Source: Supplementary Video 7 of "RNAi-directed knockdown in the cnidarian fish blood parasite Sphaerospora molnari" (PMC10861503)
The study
The authors isolate blood stages of Sphaerospora molnari, a myxozoan parasite of common carp, keep them in short-term culture, and soak them in double-stranded RNA (dsRNA) directed against one of two unusual actin genes, ACT1 or ACT2. They then examine gene expression, protein and cell behaviour. Myxozoan blood stages have a cell-in-cell organisation: a primary cell contains secondary cells.

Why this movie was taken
It is one of a set of live recordings comparing parasites given actin dsRNA with untreated cells and with cells given non-target GFP dsRNA. Here the cells were soaked in ACT2 dsRNA. The short supplementary title says 24 h; the longer legend of the same video says 48 h, but a separate video is listed for 48 h, so 24 h is likely. Single panel, unstained cells in a 96-well plate, transmitted light on an inverted microscope, 40x objective; no fluorescent marker. The methods give 29.97 frames per second and 60 s in total; no clock is printed. Scale bar 5 µm. "VEED.IO" is a video-editor watermark.

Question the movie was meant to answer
How do the shape, surface and movement of the parasite cells look after treatment with ACT2 dsRNA?

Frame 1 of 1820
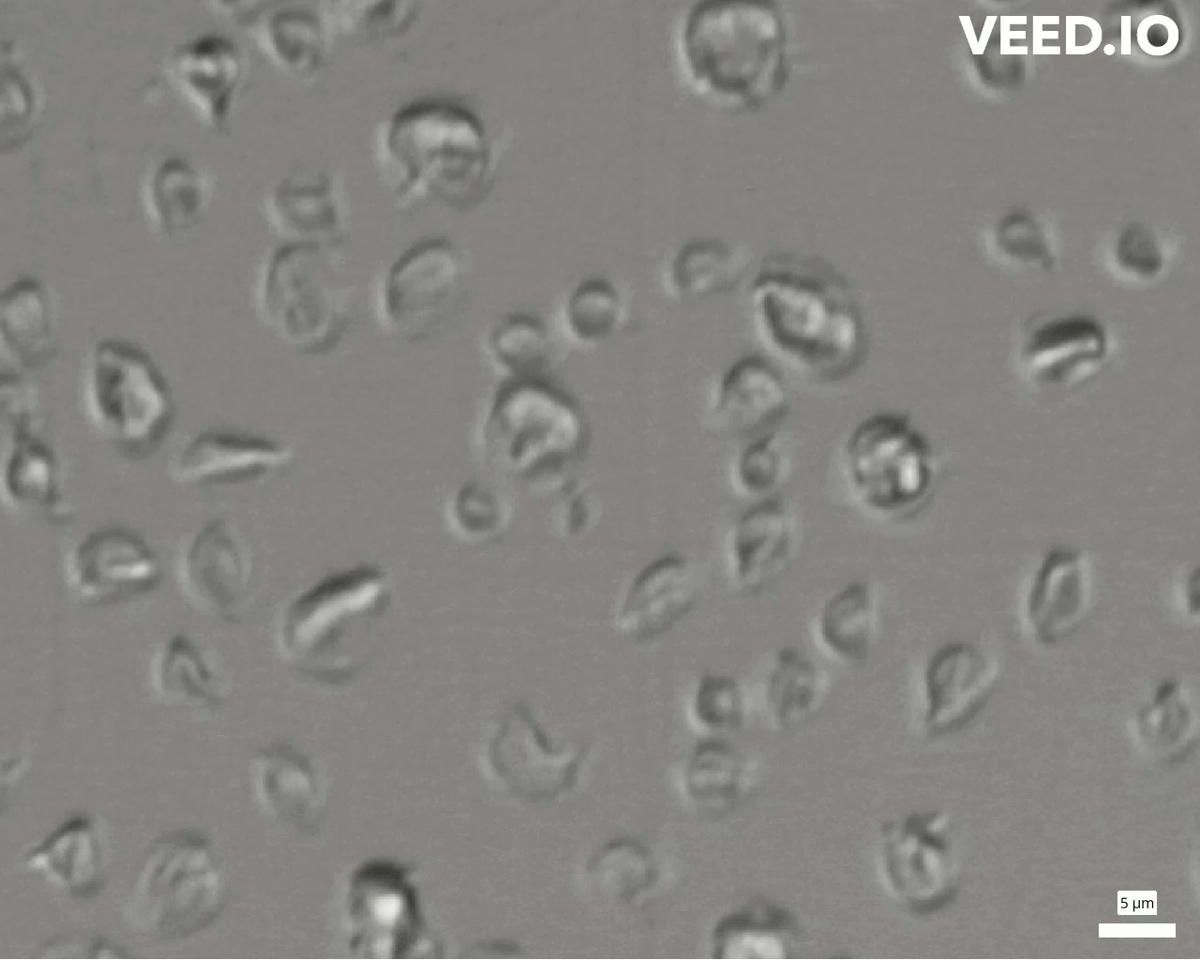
These are blood stages of *Sphaerospora molnari*, a cnidarian reduced to a few cells: a primary cell encloses secondary cells and shelters them as the parasite multiplies in carp blood. Earlier work on this species described constant tumbling on the spot: actin-rich membrane folds form and retract within 0.5–1 s while others emerge elsewhere, each giving an impulse that turns the cell, so its direction keeps changing. Parasites given an actin inhibitor stuck to carp leukocytes more often, so the motion probably helps them avoid attachment (PMC5159882). ACT2 dsRNA should direct the parasite's RNAi machinery to destroy ACT2 transcripts. If ACT2 builds or turns over the filaments behind these folds, its loss should alter cell shape, surface projections or motion, although actin protein made earlier may persist.

At this moment the population is mixed. The larger cells, about 6–7 µm across, hold refractile inner bodies, some of which are probably secondary cells, though unstained optics cannot separate these from vacuoles or granules. Other cells are spindle-shaped, crescent-shaped, pointed or ridged, so many still hold an asymmetric cortex, which suggests that cytoskeletal support has not been lost altogether. Several small cells, about 3–4 µm, are smooth and round; most blood stages hold only one secondary cell (PMC6501462), so these could be such small stages, released secondary cells, rounded-up parasites or residual host cells. A single frame cannot show whether any fold is moving.

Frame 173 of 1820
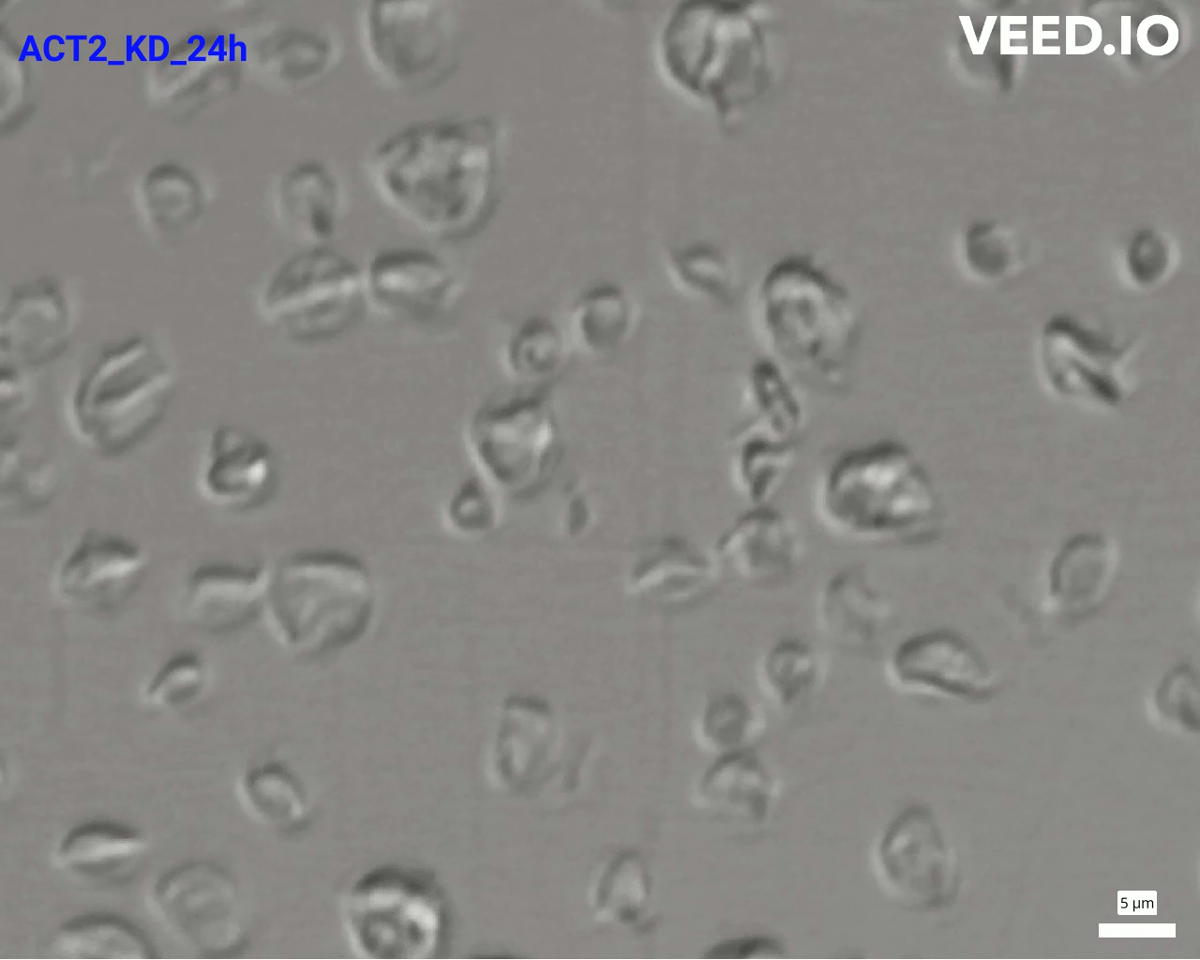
The parasites are still actively motile after 24 h of ACT2 dsRNA, a time point the movie's own label now confirms. Over about 6 s, most cells change outline from one second to the next yet stay close to where they began, so they twist and turn in place with little net travel. A large cell right of centre goes from round to angular, rounds up, opens a notch beside a pointed projection, then folds into a smooth curve and broadens again. Passive tumbling could turn a flattened cell edge-on, but it would not easily make and remove that notch, so the cortex is probably being remodelled by force.

Several small cells I called smooth and round also become pointed and then rounder again, which makes motile parasite stages more likely than inert host cells. Persisting ACT2 protein, incomplete knockdown or other actins such as ACT1 could sustain this movement. Whether it is weakened cannot be judged without the controls.

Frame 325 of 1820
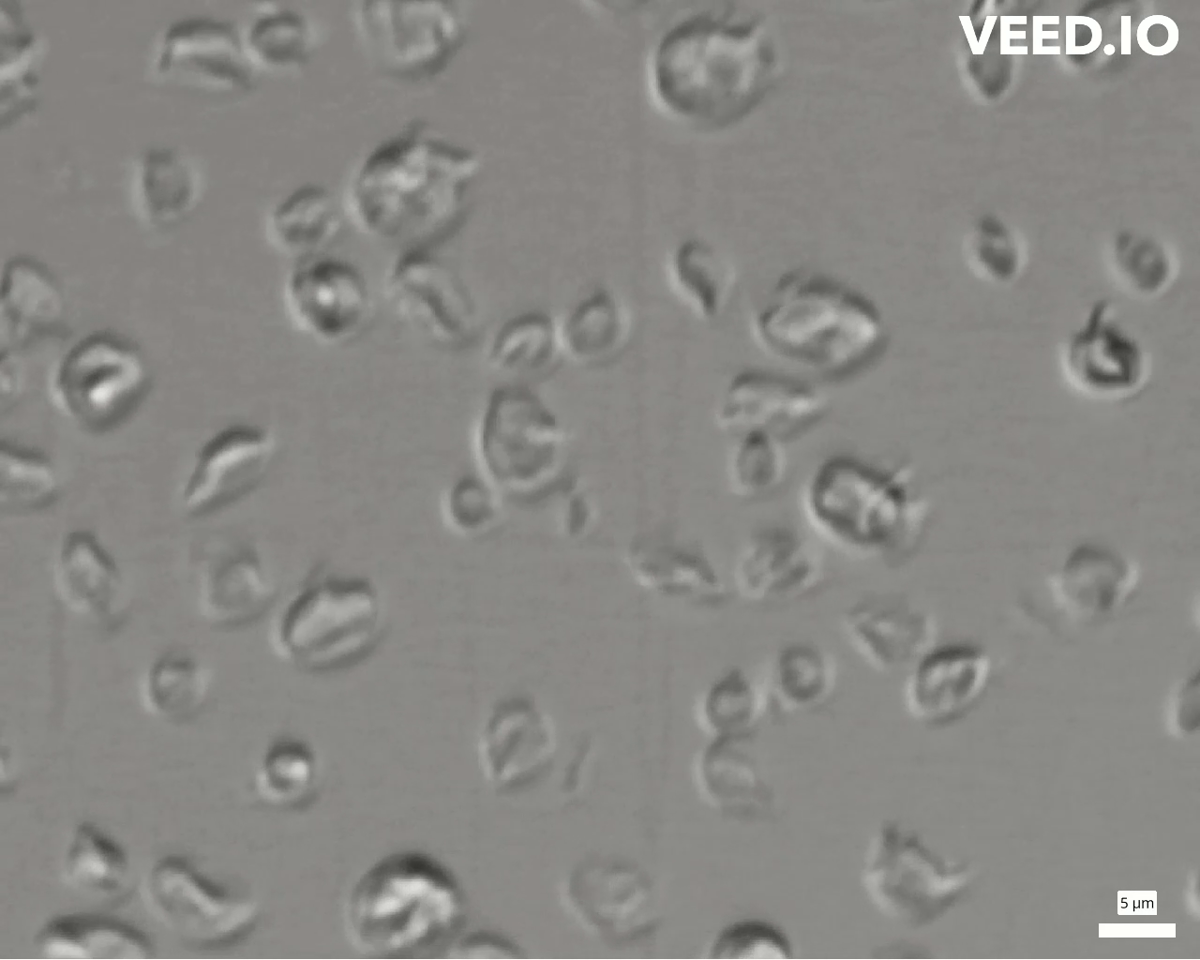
The parasites are still throwing out and withdrawing surface projections, with no sign of slowing over these 5 s. The cell at the far right, folded and notched before, stretches into a spindle for about 3 s, then contracts into a compact body and raises a pointed projection. One of the two small cells between the large ones on the right rounds up with a thin spike, loses the spike within about a second, then elongates with a ragged edge. Such rapid reversals suggest that existing cortical filaments are being rearranged or quickly turned over, though rotation may hide some projections.

A tiny fragment beside the central large cell barely changes shape, so fluid motion alone is an unlikely cause of its neighbours' deformation. Most cells, including several near-touching pairs, remain close to their starting places, so this activity still yields little travel. Whether ACT2 loss has altered the projections remains undecided.

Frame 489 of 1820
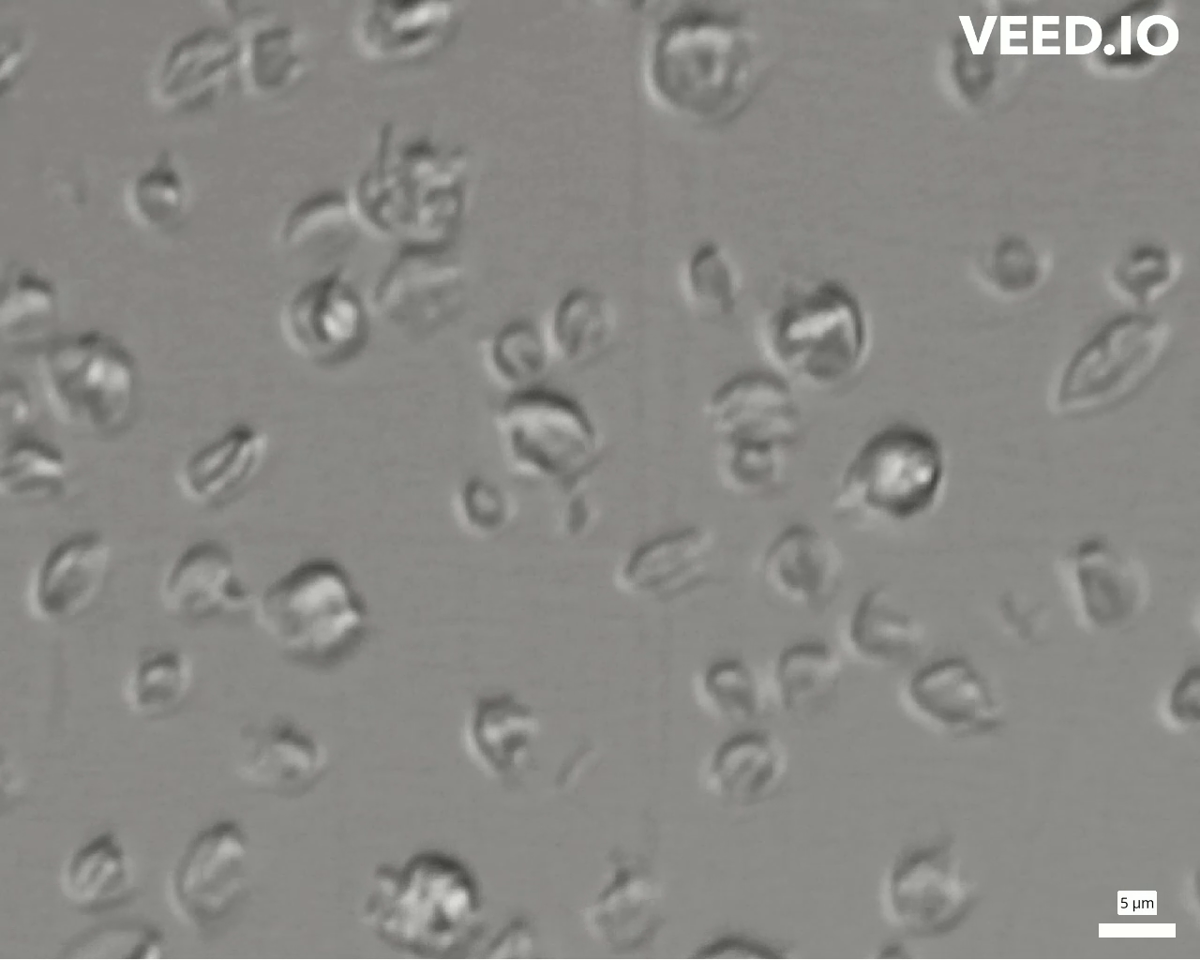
The parasites keep remodelling their surface, and one now shifts its projections from one side of the body to the other. In the large refractile cell right of centre, folds and tufts swing back and forth between the right side and the underside for about 3 s, then cross to the lower left in about 1.5 s and end as one narrow tail. The cell meanwhile goes from oblong to mushroom-shaped to nearly round, so rigid rotation alone does not explain it. Some whole-cell turning, with folds retracting and forming again at new sites, fits better and matches the tumbling described for this species (PMC5159882). Actin filaments probably drive it, though none are labelled here.

The far-right cell, compact and spiked before, alternates between short and spindle forms and ends drawn out like a leaf, so its change is reversible. ACT2 dsRNA has therefore not abolished coordinated shape change in these cells; finer defects need the controls.

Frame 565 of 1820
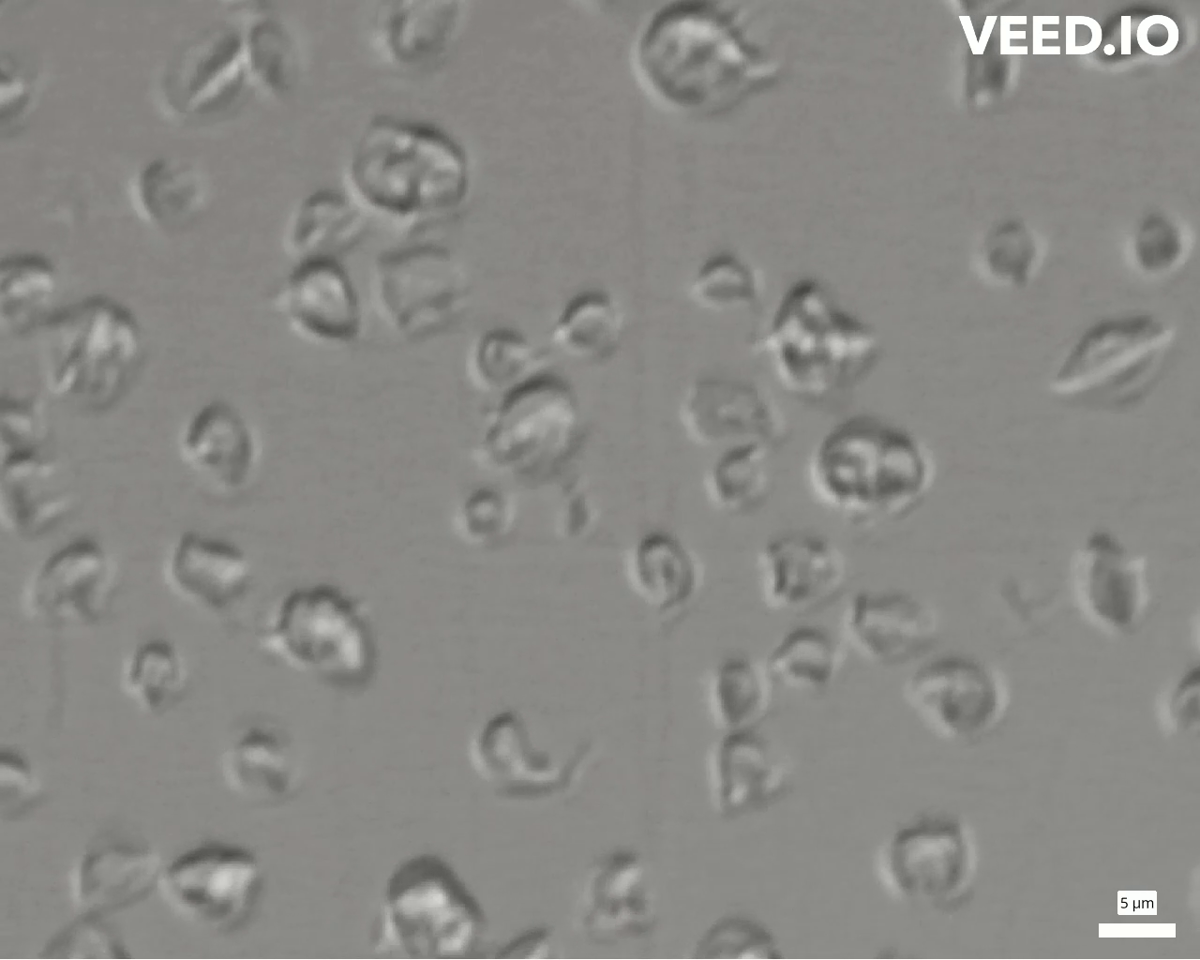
The parasites are twisting flattened, flexible bodies as well as extending projections, and whole shape cycles fit within these 2.5 s. A slender cell left of centre goes from narrow to broad in about 0.4 s, narrows again, bends into a thin curve, then broadens. The alternation alone could be a flat cell rolling edge-on and face-on, but the bend points to active twisting. A larger cell near the left edge likewise folds into a bright crescent within about 1.3 s, then reopens with a ruffled outline. The far-right cell shortens and draws out into a spindle once more.

Below the slender cell, a large parasite loses a tail, becomes smooth, then raises a spike on another side within about 0.4 s. Such speed probably needs force on an existing cortical network, perhaps with rapid filament turnover. The comma-shaped cell at lower centre may only be touching a strand that already lay beside it. Bending and projection thus persist despite ACT2 dsRNA, though knockdown is not measured here.

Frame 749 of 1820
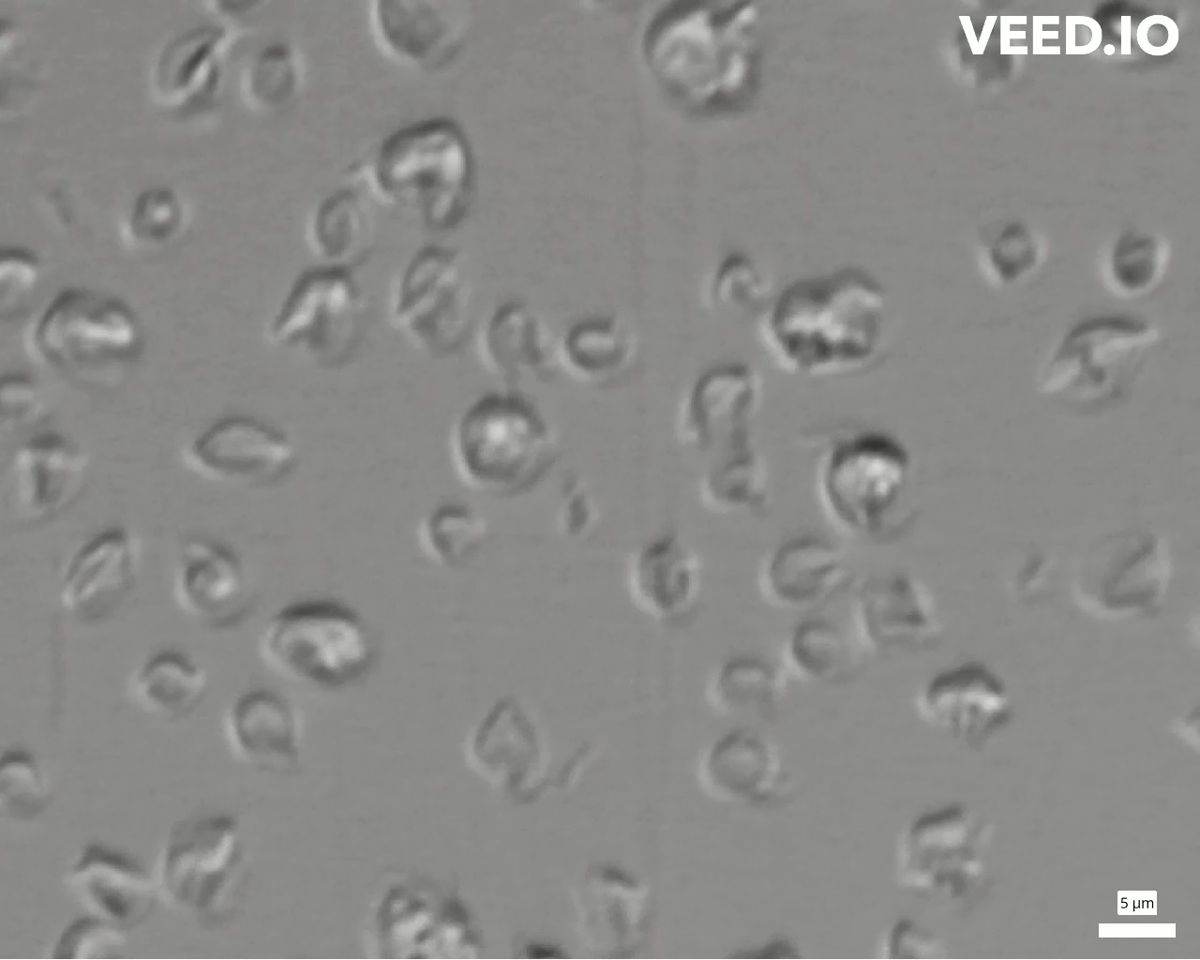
The parasites keep deforming over these 6 s, and in the largest cells the refractile contents shift along with the surface. The refractile cell right of centre starts round with two bright bodies side by side, draws out a corner, becomes jagged, then compacts around a single bright mass. Its neighbour above repeatedly changes between rounded, angular and oblong, with its contents in a new arrangement each time. If some of these bodies are secondary cells, the primary cell's cortex is probably carrying and squeezing them as it twists, though rolling would also change how they overlap.

The far-right cell narrows to a sharp spindle and then kinks into a Z-like shape within about 1 s, which supports active twisting. The comma-shaped cell becomes leaf-like while the strand stays behind, so the strand was not its projection. Two cells left of the refractile pair touch, separate and touch again, so their final joined outline is contact rather than evidence of fusion or division. ACT2 dsRNA still shows no arrest of motility here.

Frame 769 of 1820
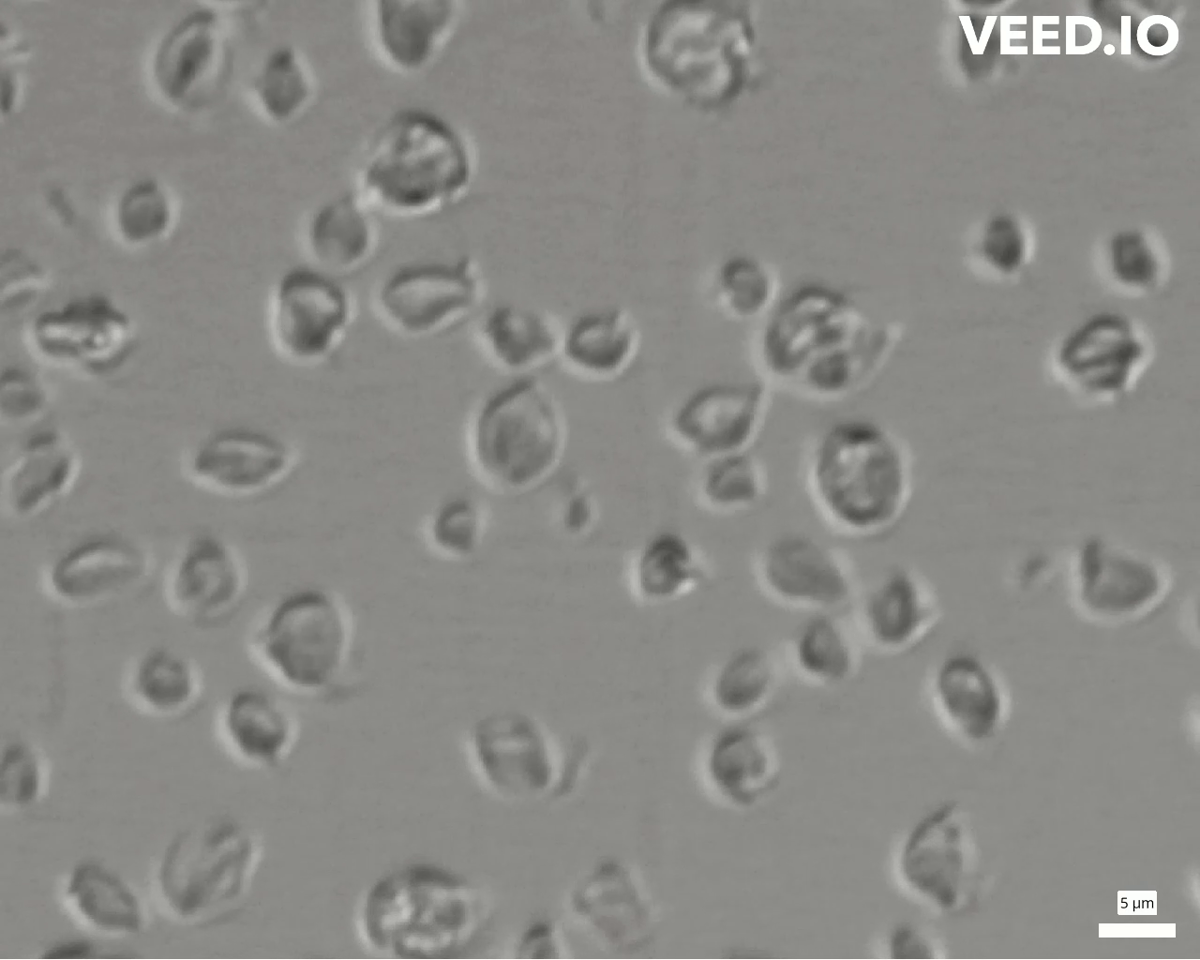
The parasites go through large shape changes in under 0.7 s, so this fast remodelling persists after ACT2 dsRNA. The central round cell pulls up into a drop within about 0.2 s, with its tip reaching the small cell above, then relaxes into a broad ovoid. Up and to its left, an upright, ridged cell rounds up, then lengthens sideways and ends with a small spike at one end. The far-right cell goes from its kinked form to a thin spindle, then to a compact body. The slender leaf-like cell hardly changes, so activity varies between neighbours.

Focus jumps about 0.3 s before the end, so the darker interiors across the whole field are not a cell response. The new plane resolves several rounded bodies in the upper refractile cell, probably secondary cells. Its lower neighbour, compact around one bright mass before, now has mottled contents, so the number of bodies that can be seen depends partly on focal plane. The joined pair beside them now shows two distinct outlines, supporting contact.

